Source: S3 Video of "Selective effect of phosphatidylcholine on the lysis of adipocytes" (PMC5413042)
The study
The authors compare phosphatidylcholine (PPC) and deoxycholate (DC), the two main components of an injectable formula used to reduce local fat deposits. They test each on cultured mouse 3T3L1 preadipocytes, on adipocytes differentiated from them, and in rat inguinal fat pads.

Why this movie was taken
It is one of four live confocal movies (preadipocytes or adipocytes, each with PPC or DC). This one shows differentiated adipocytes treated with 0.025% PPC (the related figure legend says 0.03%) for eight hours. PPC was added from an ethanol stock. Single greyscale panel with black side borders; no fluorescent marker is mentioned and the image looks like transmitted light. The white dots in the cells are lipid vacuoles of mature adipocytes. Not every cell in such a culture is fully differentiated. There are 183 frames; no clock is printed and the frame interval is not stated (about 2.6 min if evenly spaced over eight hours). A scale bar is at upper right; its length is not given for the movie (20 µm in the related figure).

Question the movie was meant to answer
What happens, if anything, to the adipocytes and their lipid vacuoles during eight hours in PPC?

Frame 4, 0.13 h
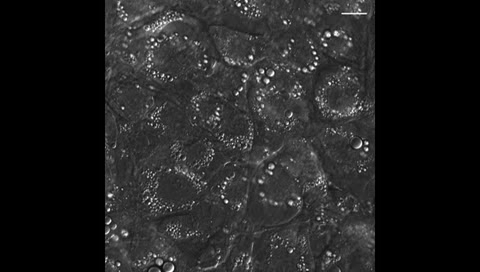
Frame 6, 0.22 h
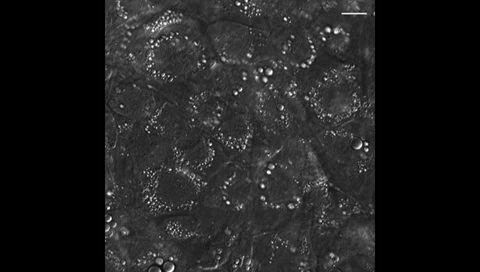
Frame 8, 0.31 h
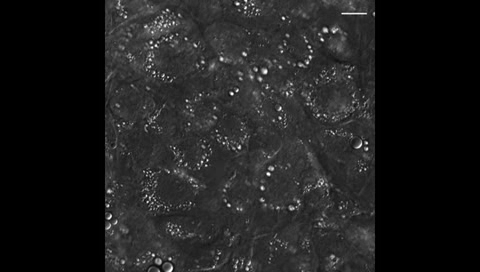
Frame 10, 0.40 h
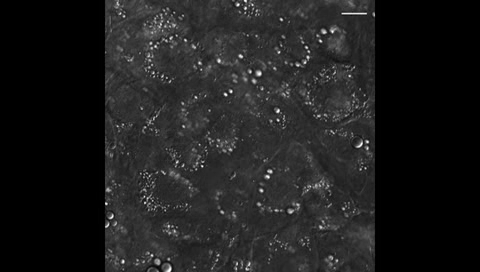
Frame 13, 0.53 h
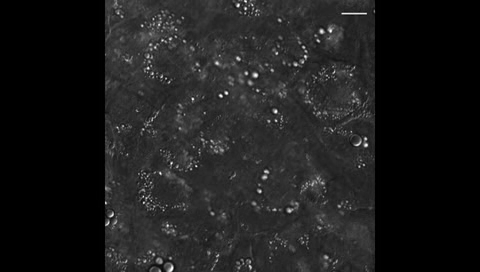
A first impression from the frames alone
Cell margins are lost in stages while strongly refracting lipid and the dish speck stay visible. Frames: most central and lower margins fade between about 0.13 and 0.53 h, the flattened right-edge cell's at about 3.25-3.6 h, and the margin above the big-droplet cell at about 5.0-5.6 h. Large droplets and several patches of tiny ones remain. Established: contrast at a cell edge depends on cell thickness and on the refractive-index difference between cytoplasm and medium, and permeabilised cells lose soluble protein. Inference: cells may become leaky one at a time, so cytoplasm approaches the index of the medium while lipid does not, giving lysis without blebs or bursting. Flattening or a focal shift is the main alternative, especially for the early wave.

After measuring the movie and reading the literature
Treated fat cells turn ghostly at different times
In one field of fat cells given phosphatidylcholine, most of the strongest cell outlines faded within about half to one hour while many fat droplets stayed sharp, and one cell kept its edge for over three hours and then lost it in minutes; this looks like cell death, but no test for leaking cells was made.

Whether these fat cells leaked cannot be told: the movie has no dye, no z-stack and no vehicle control. What can be told is that, in this one field, cell outlines weaken early while many droplets remain sharp.

Of the 24 strongest outline segments at frame 3, 15 had lost at least 30% of their strength by frame 20, against 3-4 of 24 in the deoxycholate adipocyte movie at a matched time. Only one or two had lost half, so 'weaken' is safer than 'vanish'. Whole-field line texture falls from 0.29-0.37 to about 0.2 by frame 13 and 0.13 late, while in deoxycholate it rises. By the end the fixed-location count is less clear, 20 of 24 against 13 of 24, because cells move off the marked places.

The staging claim rests on little. One cell at the right edge holds a border at 0.64 to frame 76 and falls to 0.26 by frame 88. As it goes, 28 of 39 droplets in the upper right shift left and none right, against 1 of 45 in the lower field; the area is then nearly still. This may be tension released or a pull from elsewhere. A second boundary breaks at about frames 112-128 by eye, but my profile did not register it.

Simple artefacts do poorly. The darker deoxycholate movie keeps its line texture and motion. A large droplet and a small-droplet cluster stay equally sharp, though one bottom group softens; the speck is constant from frame 14. Refocusing is thus unlikely for the later losses, but the step at frame 3 to 4 leaves it open for part of the early wave.

Death of these cells is my best reading (0.8). Leakage with index matching is one cause (0.4); thinning or retraction nearly as likely. Fig 2F shows caspase-3 and PARP cleavage with loading controls kept, which does not suit wholesale lysis.

The source paper claims lysis, and its Fig 2D shows outlines gone and droplets left at 8 h without comment. The nearest other paper opened, PMC3261832, finds PPC apoptosis and assigns lysis to deoxycholate. Loss of mass and micromotion after permeabilisation or fixation is known. What remains new is timing in a single field: a modest case of a known kind.

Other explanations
1. Flattening, retraction or collapse of dying cells without leakage: 0.35. FOR: large cell movement in fr 4-16, local shift at fr 74-90 could pull an edge out of view, some droplets blur. AGAINST: edge loss within minutes with droplets unchanged. Not excluded.
2. Focus shift: 0.12 for the early wave, 0.03 for the later losses. FOR: step at fr 3->4, some blur, bottom droplets soften, speck clear only from about fr 8. AGAINST: right big droplet and lower-left cluster equally sharp throughout; speck constant from fr 14; late losses local.
3. Dimming, scaling, compression: 0.05. FOR: median 65 -> 30, late blocks. AGAINST: loss mostly early; droplets keep normalised contrast; S4 darker yet keeps line texture.
4. Apoptosis, with or without secondary lysis: compatible. FOR: cleaved caspase-3 and PARP, Fig 2F. AGAINST as sole cause: no blebbing or rounding evident.
5. Vehicle or light damage: no vehicle movie; the paper states that 0.1% ethanol did not reduce viability, and S1 (same vehicle) and S4 keep moving.

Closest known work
Nearest: PMC5413042 (source, opened): same movie, claims lysis, Fig 2D shows the endpoint. Left as new: the timing (early wave, one measured late cell), accompanying stillness and the local shift.
PMC3261832 (opened, passages): PPC alone gives caspase-dependent death of 3T3-L1 cells, with morphology different from the membrane disturbance of the formula; membrane lysis assigned to DC. No time-lapse in passages read.
PMC13168754 (opened, passages): Annexin V/DAPI read as apoptosis not necrosis, 25 mg/ml, 24 h; far higher dose and later.
PMC8988282 (review, opened, passages): DC necrosis, PPC apoptosis.
PMC6453443 (opened, matched passages): PPC lipolysis and apoptosis at 24 h; no margin imaging found.
PMC6716545 (opened, passages): Triton lowers single-cell mass density by about 20%, fixation ends micromotion; other cells and agents.
PMC5571175 (abstract only, not opened): melittin-induced haemoglobin leakage by refractive-index imaging.

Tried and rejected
Box texture and the profile of the second late boundary did not show the late losses seen by eye. First speck template misplaced, redone. Last-motion map unreliable in dim tiles. Fixed-location counting fails at late times because cells move. First script failed on an import. An earlier draft gave the shift as 3.5 px (a 10th percentile of a coarse field) and read it as tension release; droplet tracks show up to 7 px and do not settle the direction of force. Whole-field drift and dimming rejected as main cause.

